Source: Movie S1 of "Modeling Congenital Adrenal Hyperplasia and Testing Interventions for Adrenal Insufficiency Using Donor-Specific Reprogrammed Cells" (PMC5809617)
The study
The authors take human cells that are easy to collect (from urine, skin and blood), force them to express the transcription factor steroidogenic factor-1 (SF1, gene NR5A1) from a lentivirus, and test whether they can be turned into steroid-producing cells.

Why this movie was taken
It follows human urine-derived stem cells (USCs) in culture after infection with the SF1 lentivirus. It is a single-panel, greyscale time-lapse, apparently transmitted light, covering 48 h. The vector also encodes GFP, but no fluorescence channel is evident in the frames. No uninfected or empty-vector control is shown alongside. The delay between infection and the first frame, the frame interval and the magnification are not stated; no clock or scale bar is visible. In the general protocol the virus is used at a multiplicity of infection of 200, medium is replaced after 12 h and drug treatments (8-br-cAMP, an activator of protein kinase A) begin after two days; whether the filmed cells received any drug is not stated.

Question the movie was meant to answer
Does the appearance of the cells change after SF1 infection, and if so how and when?

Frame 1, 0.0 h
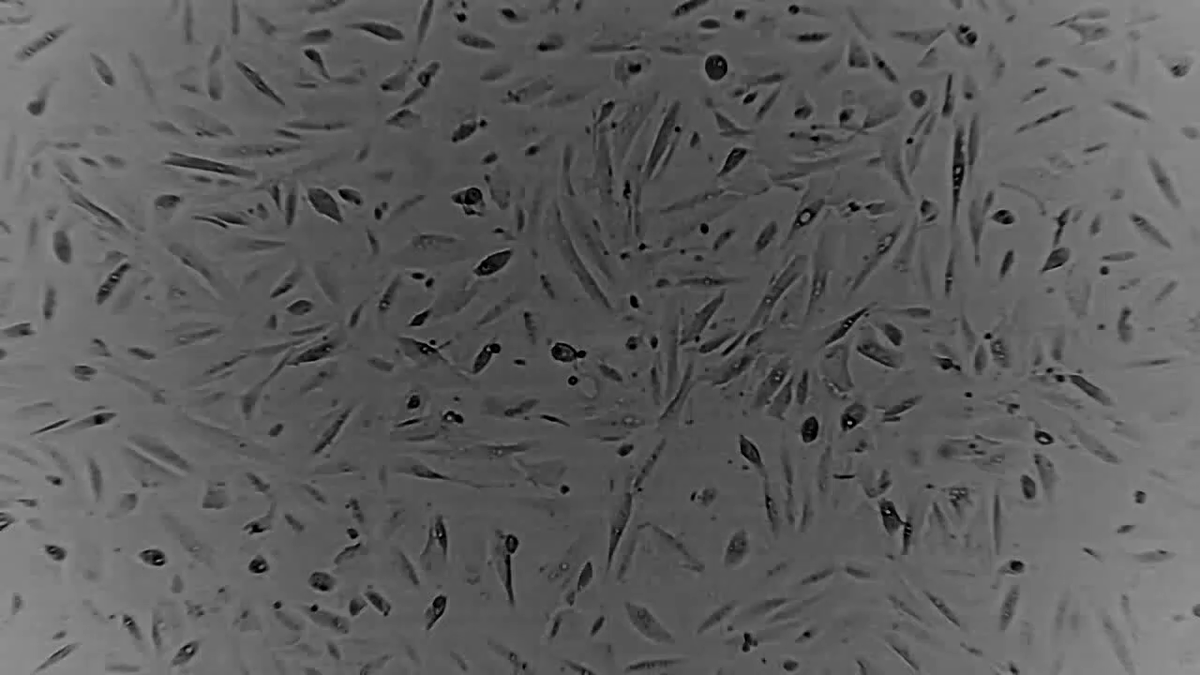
These are human urine-derived stem cells, adherent cells that resemble mesenchymal progenitors and do not normally make steroids. Their spindle shape depends on actin stress fibres pulling against adhesions to the dish. The lentivirus must enter, reverse-transcribe and integrate before the cells can make SF1, a nuclear receptor that in adrenal and gonadal cells switches on cholesterol-import and steroid-synthesis genes such as STAR and CYP11A1, with cAMP–PKA signalling boosting the programme. In human amniotic-membrane mesenchymal cells, lentiviral SF1 raised STAR, CYP11A1 and progesterone output, yet the cells looked no different from GFP controls at 48 h (PMC11445051). A change of shape is therefore not a required step of the programme. The movie asks whether these cells remodel anyway; shape alone cannot report steroid output.

At this point the population still looks largely mesenchymal. Most cells are elongated and tapered, some lie parallel in small local groups, and others are spread so thin that they barely stand out, all signs of firm attachment. The layer is well populated but keeps open gaps, so cells have room to move. A minority are already compact and dark, probably rounding for division, loosely attached or stressed by the high viral dose, and the small dense bodies are probably dead cells or fragments. Several cells hold refractile inclusions, perhaps vacuoles or lipid. Because the time since infection is unknown, this is a starting reference, not a proven pre-SF1 state.

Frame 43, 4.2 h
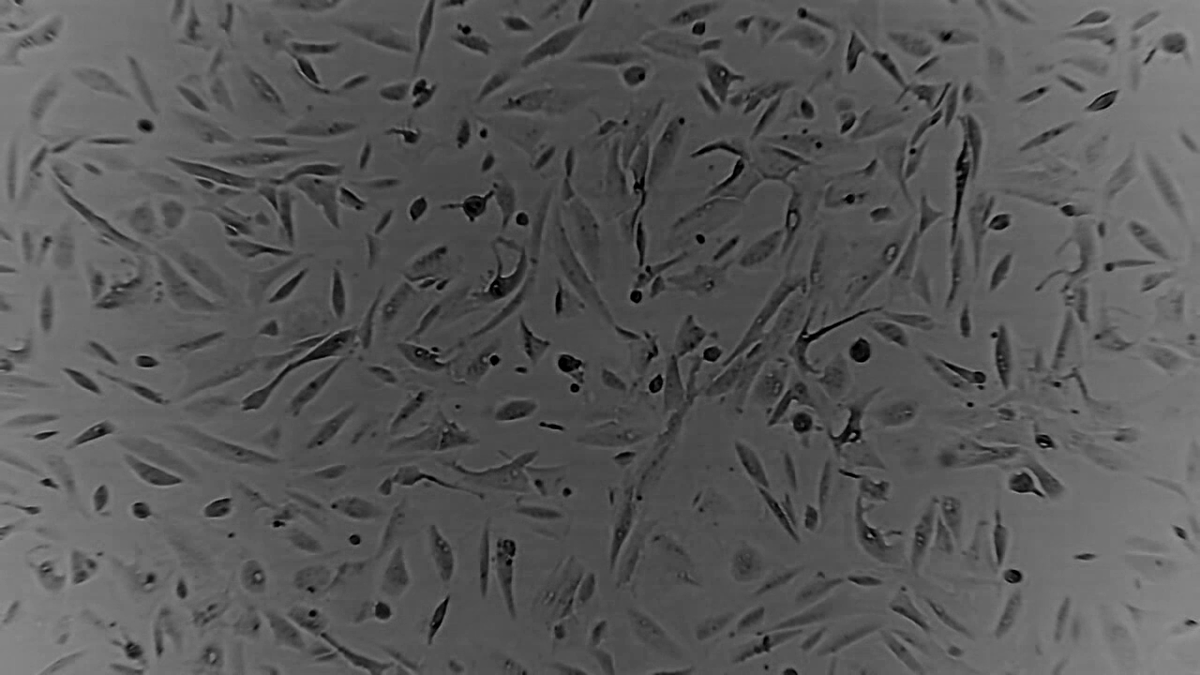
The cells start out mobile and then rapidly slow down. In the first 1–1.5 h they shift, change outline and rearrange; by 2–4 h the change between successive images has fallen about fivefold, and most cells stay where they are. Several compact cells spread in this period: a dark oval cell right of centre flattens into a broad, pale one by about 1.5 h, and others do the same, so early adhesion is often growing. This fits cells settling after being disturbed, for instance by handling or viral exposure, although the time since infection is unknown.

A minority go the other way. Several formerly smooth spindles become bent, hooked or branched, with concave edges strung between the points still anchored, probably as actomyosin pulls in unanchored membrane while the remaining adhesions resist. In the right half of the field, one cell keeps a long, thin process behind a compact body and another bends into a hook. Both shapes appear within about 2 h, then largely hold.

A nearby elongated cell rounds up, already compact within about 20 min and round by 3–4 h, and no division follows by 4.2 h. Another is round from the start and stays so, long for an ordinary mitosis. Migration, viral stress or early SF1 action could all contribute; without a control, none can be assigned to SF1.

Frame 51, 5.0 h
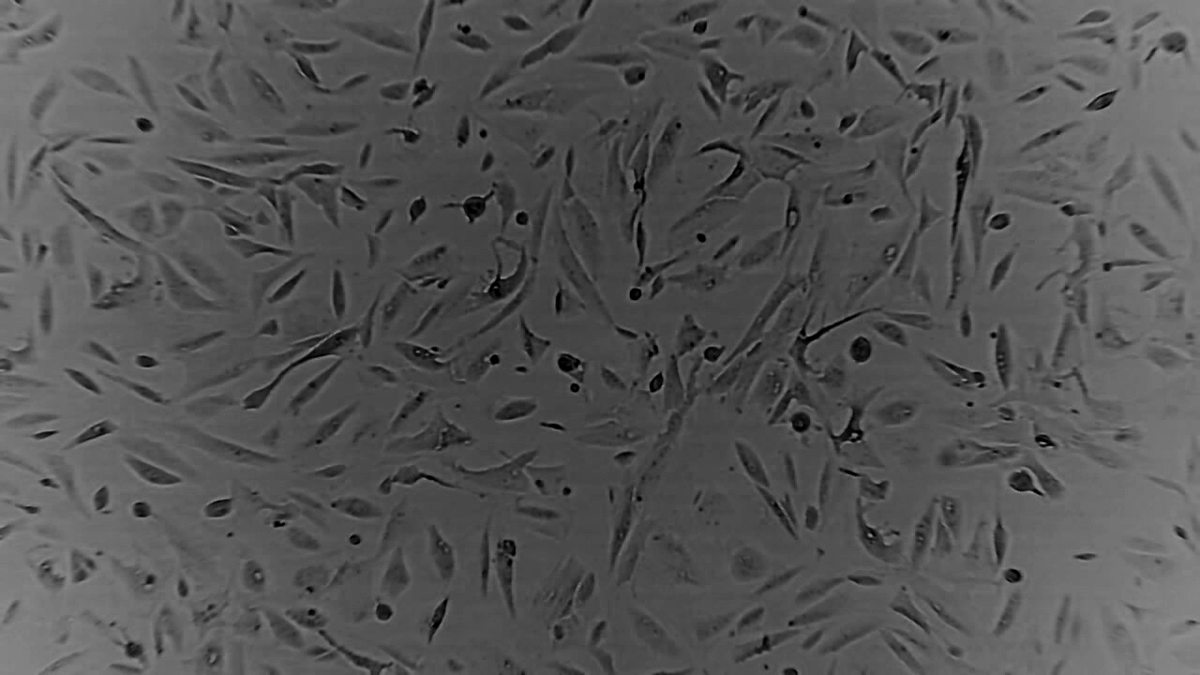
The culture keeps changing at the slow pace it had already reached: over these roughly 50 min, no cell clearly divides, detaches or changes class of shape, and most of the population stays spindle-shaped. The interval is simply short beside the hours that remodelling takes, so it does not mark a pause. The cell with the long, thin process neither retracts it nor spreads back out, and the hooked and branched cells keep their concave edges. Their remaining adhesions are probably holding against actomyosin tension, since nothing has run on into detachment.

The two rounded cells near that long process also stay single and round. For the one round since the start, this adds to the case against ordinary mitosis. The cell that rounded more recently could still be in a slow or arrested division, or be stressed and weakly attached.

This small change does not show whether SF1 is being made yet, because provirus integration and early transcription can proceed without any visible change in shape.

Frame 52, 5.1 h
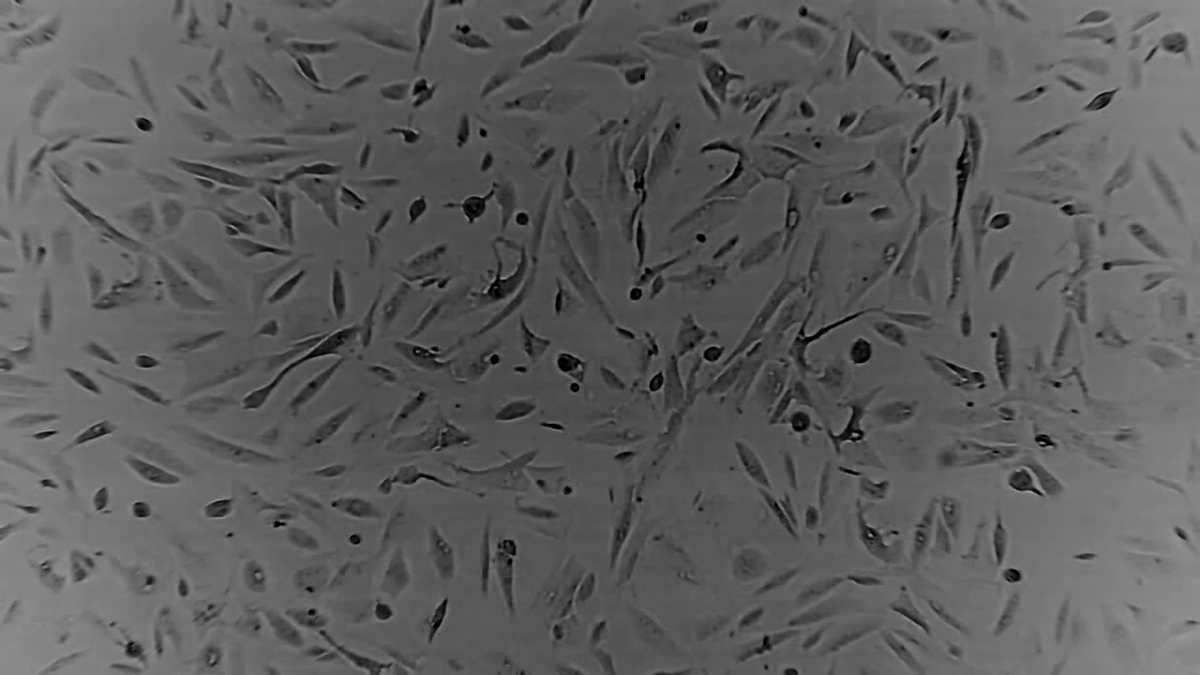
The culture does not visibly change between these two successive images: the spindle-shaped majority, the hooked and branched cells, and the cell with the long, thin process all keep their outlines and anchor points. Each image in this recording is repeated for about three frames, so this is one real step of about 18 min rather than 6. That fits the slow pace of mesenchymal cells, whose adhesions usually turn over across many minutes and whose bodies move appreciably only over hours. The field brightens evenly, an illumination change rather than cells thinning.

The two rounded cells near the long process show no elongation or cleavage furrow, so neither is visibly dividing. Blebs come and go within a minute or so and would be missed at this spacing, so early apoptosis cannot be excluded. The cells are probably held round by cortical tension with few adhesions, whether through mitotic delay or stress. A programme driven by SF1 transcription would be expected to change cell shape over hours, so this stillness neither supports nor weakens it.

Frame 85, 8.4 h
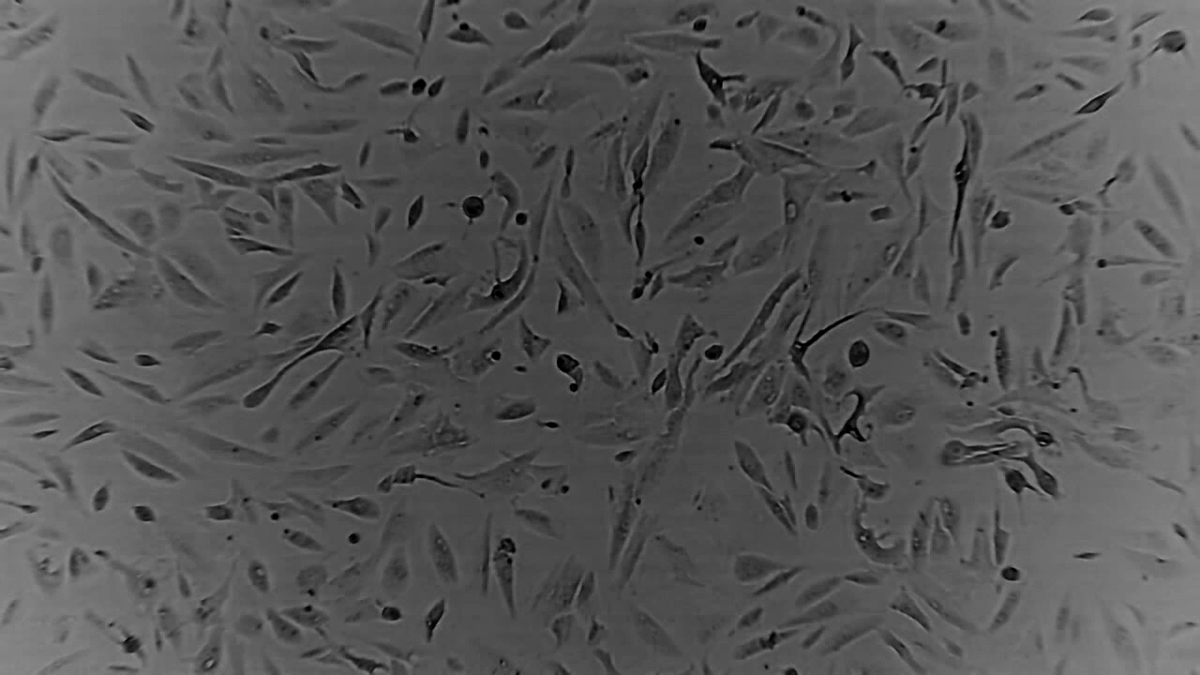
Individual cells go on shifting the balance between contractile tension and adhesion, and several hours now make this visible. To the right of the two rounded cells, a broad, thin cell draws into dark, narrow strands from about 6.8 h. The branched cell beside the pair narrows into slender arms. Actomyosin is probably gathering these cells' membrane between the adhesions that remain. In the upper part of the field, one cell that already had a short process gradually condenses into a dark, tapered branch between about 6 and 8 h. The hook-shaped cell thins along its arc from about 7 h, and by 8.4 h its dark tip, still in place, is separated from the lower arm, so the bridge between two anchored ends has given way.

The change also runs the other way. The rounded cell nearer the branched one becomes less compact and puts out short processes without visibly dividing, so its rounding is at least partly reversible, which weakens the arrest reading. Its partner stays single, only slightly tapered. Lower down, a flat cell becomes wedge-shaped, consistent with either retraction of one side or polarising to migrate.

Most cells remain spindle-shaped, so these scattered changes fit motility or viral stress as well as SF1 action.

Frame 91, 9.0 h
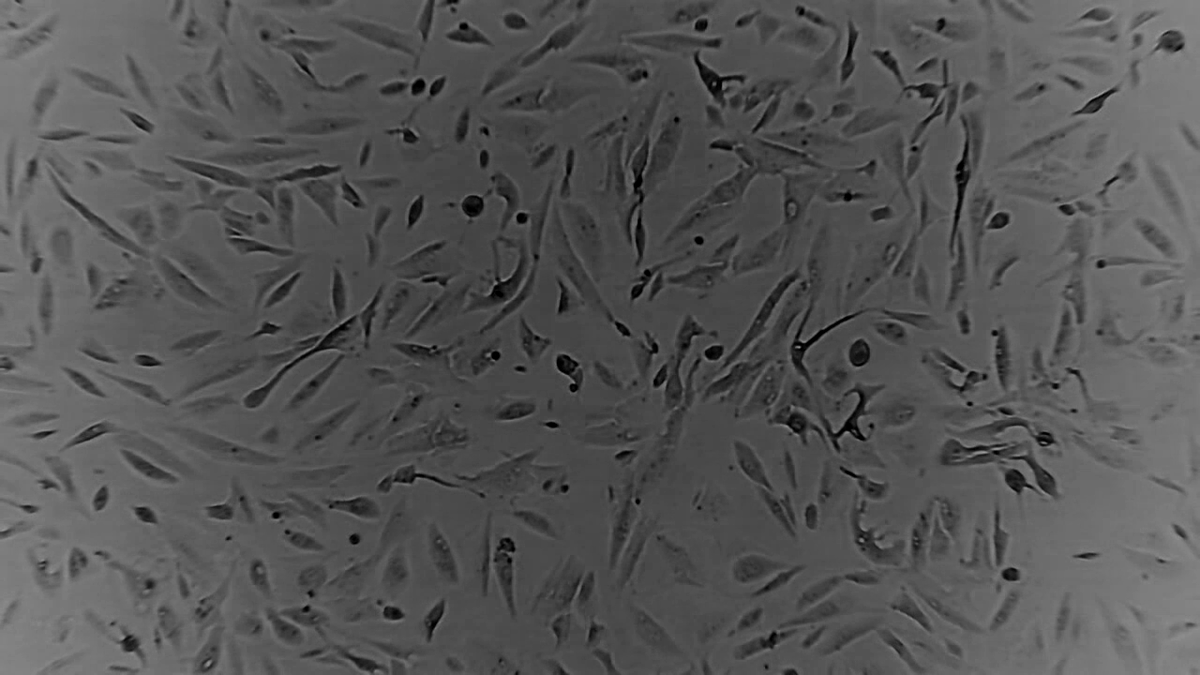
Little changes over about 36 min, as expected from the slow and roughly steady pace of the preceding hours. Most cells keep their outlines, and the strands drawn out of the broad, thin cell rearrange only slightly. The contraction seen earlier has neither spread through the population nor led to obvious detachment; the remaining adhesions are probably holding against actomyosin tension.

The rounded cell beside the long process stays single, and its partner near the branched cell keeps its short processes, so its partial respreading has not reversed.

Left of centre, another round cell keeps fine threads running outward from its body. It was compact from the first frame, with side processes that have thinned as the body became smoothly round. These look like retraction fibres, the adhesive tethers left when a cell pulls in, so it probably rounded while still anchored. Mitotic rounding leaves such fibres, but so can stress-induced contraction; its long compact history and lack of a furrow favour stress. Nearby, a curved cell holds its thin, loop-like extension, again suggesting stable anchorage.

So short an interval gives no evidence for or against SF1 activity.

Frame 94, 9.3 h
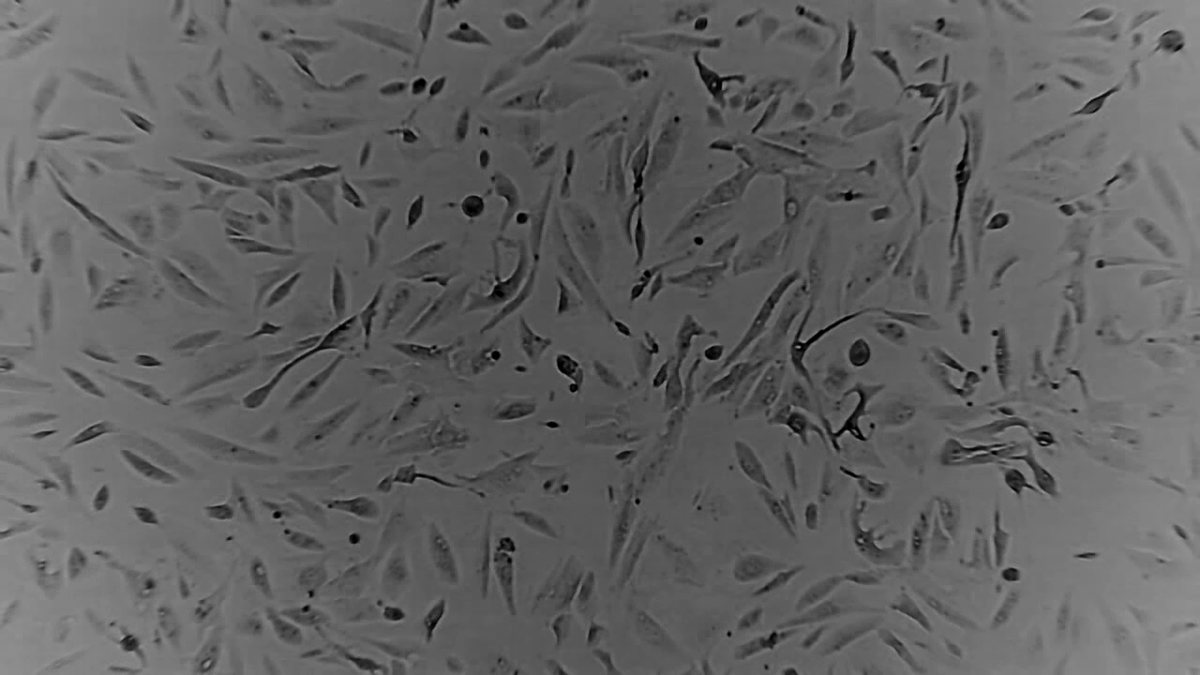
From one image to the next, about 18 min apart, most cells keep their outlines, and the dark strands drawn from the broad, thin cell persist almost unchanged. No wave of contraction or detachment spreads from the cells that remodelled earlier, as expected if each cell changes on its own over hours. The rounded cell beside the long process again shows neither a furrow nor respreading, so its prolonged rounding remains unexplained.

The clearest local change is just right of that cell, where a small dense body that had been touching a compact, irregular cell now sits apart from it. It could be a shed fragment of a stressed or dying cell, or loose debris that was only resting there. The neighbouring cell keeps its shape, so this separation does not establish that it is dying.

Such a small, isolated event says nothing specific about SF1, whose transcriptional effects would be expected to unfold over hours.

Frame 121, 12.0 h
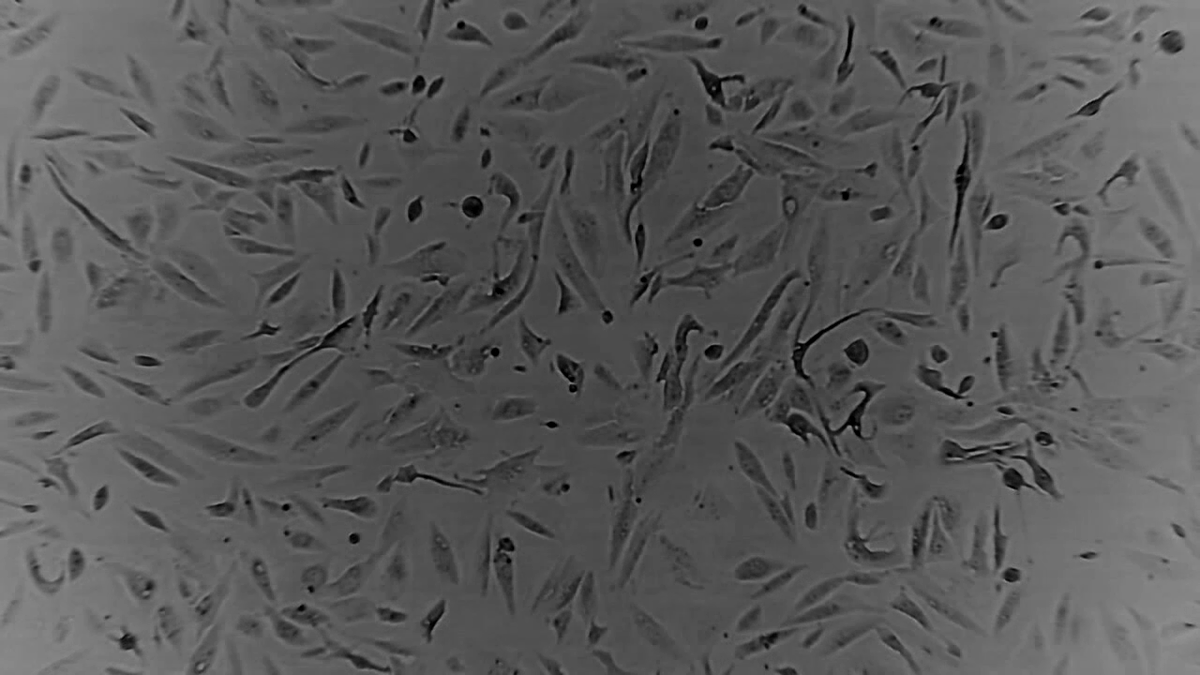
Contraction and adhesion loss continue in scattered cells, while most of the culture stays spindle-shaped. Near the right edge, a pale, elongated cell gathers into a hook by about 10.6 h, and its neighbour condenses into a branched form. At lower left, a thinly spread cell becomes a crescent. These shapes again suggest actomyosin drawing in poorly anchored membrane around the adhesions that remain.

Near the centre, the dark tip of a spindle pulls back into a compact bead by 10.2 h, perhaps a trailing tail losing its anchor, or a small cell rounding. A compact cell to its left lengthens again, so some contraction is still reversible.

The long-rounded cell stays single but turns slightly angular. Just to its right, between 11.7 and 12.0 h, an elongated strip becomes a compact round body within one image step, while the wedge beside it hardly changes. So fast a change suggests that its last anchor on one side let go; no mitotic sequence is visible.

Without a control, SF1, viral stress and motility remain indistinguishable.

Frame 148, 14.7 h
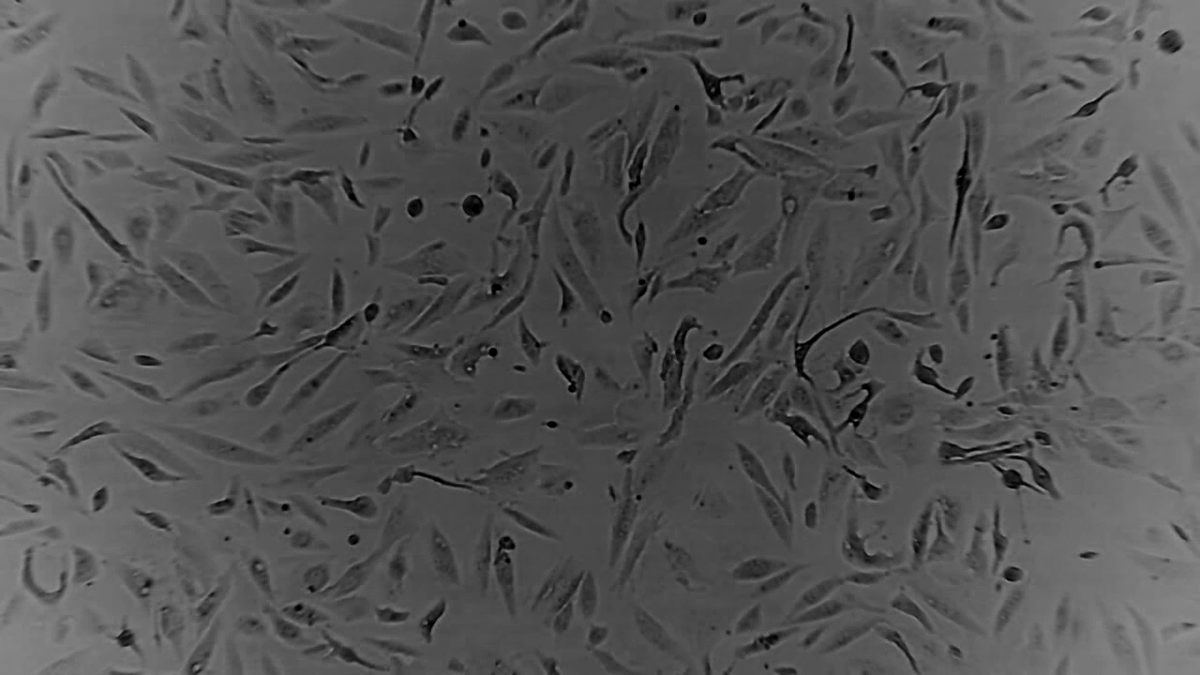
Individual cells keep losing spread area, while others stop at an intermediate shape. Near the right edge, the branched neighbour of the hooked cell pulls most of its body into a dense head with a short tail. The hooked cell itself keeps its open arch, growing only thicker and darker, so a hook can be stable for hours, probably because its two ends stay anchored. Left of centre, a pale curved cell condenses into a dark, pointed form. In each, actomyosin is probably reeling in membrane as far as the surviving anchors allow.

Two cells round up. The tapered cell beside the large round cell left of centre becomes nearly spherical. The spiky cell at the upper end of the branched strand gathers in gradually and is compact by 14.7 h. Either could be entering mitosis or detaching under stress; neither has divided.

The crescent at lower left persists, so its anchors hold, and the long-rounded cell remains single. Most cells stay spindle-shaped, and the densely contracted area of the whole culture has hardly grown since the start. These scattered contractions are compatible with SF1 action, but equally with viral stress.

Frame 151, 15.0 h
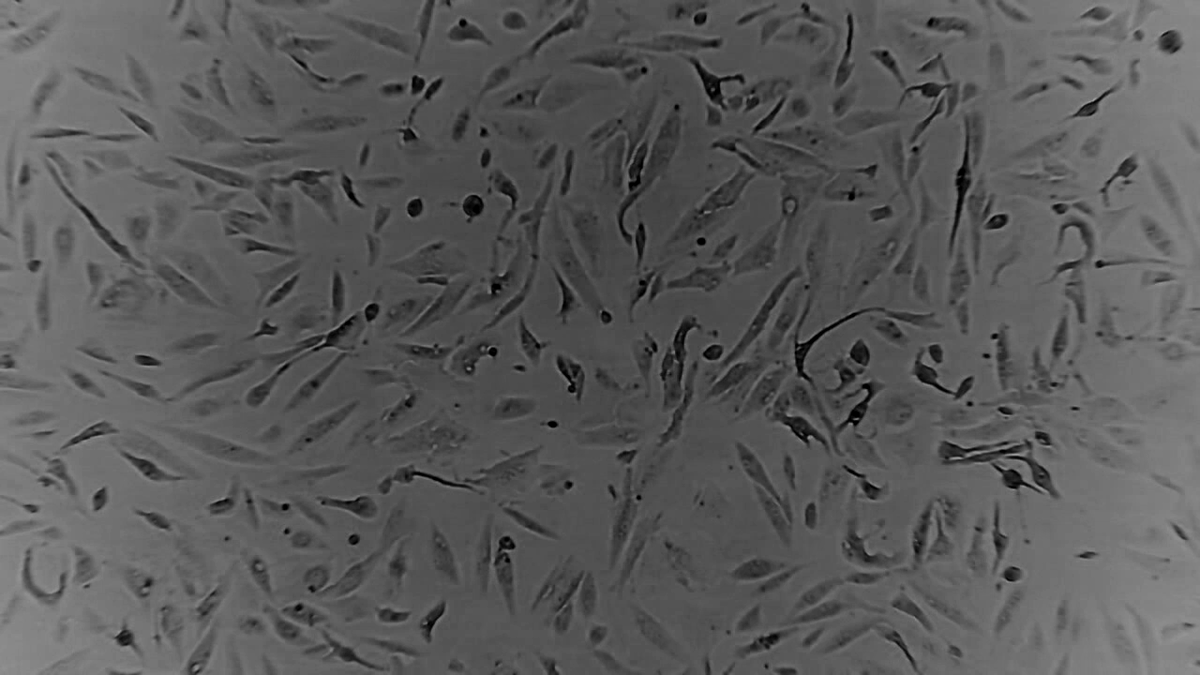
From one image to the next, about 18 min apart, no cell clearly contracts, respreads, divides or detaches, and the spindle-shaped majority keeps its outlines. This single step reflects the slow pace of change rather than a pause in it. Contraction in this population still comes in scattered local events, probably when individual anchors fail.

The two recently rounded cells stay compact without a furrow. The one at the upper end of the branched strand remains next to its elongated neighbour, so it has not floated free. This is too short a wait to exclude mitosis in either. The large round cell left of centre is different: it was already round at 9.0 h and still keeps a fine lateral thread, probably a retraction fibre. At least 6 h of rounding without division makes ordinary mitosis unlikely and favours arrest or stress-induced contraction while still tethered.

The stillness says nothing about whether SF1 is active.

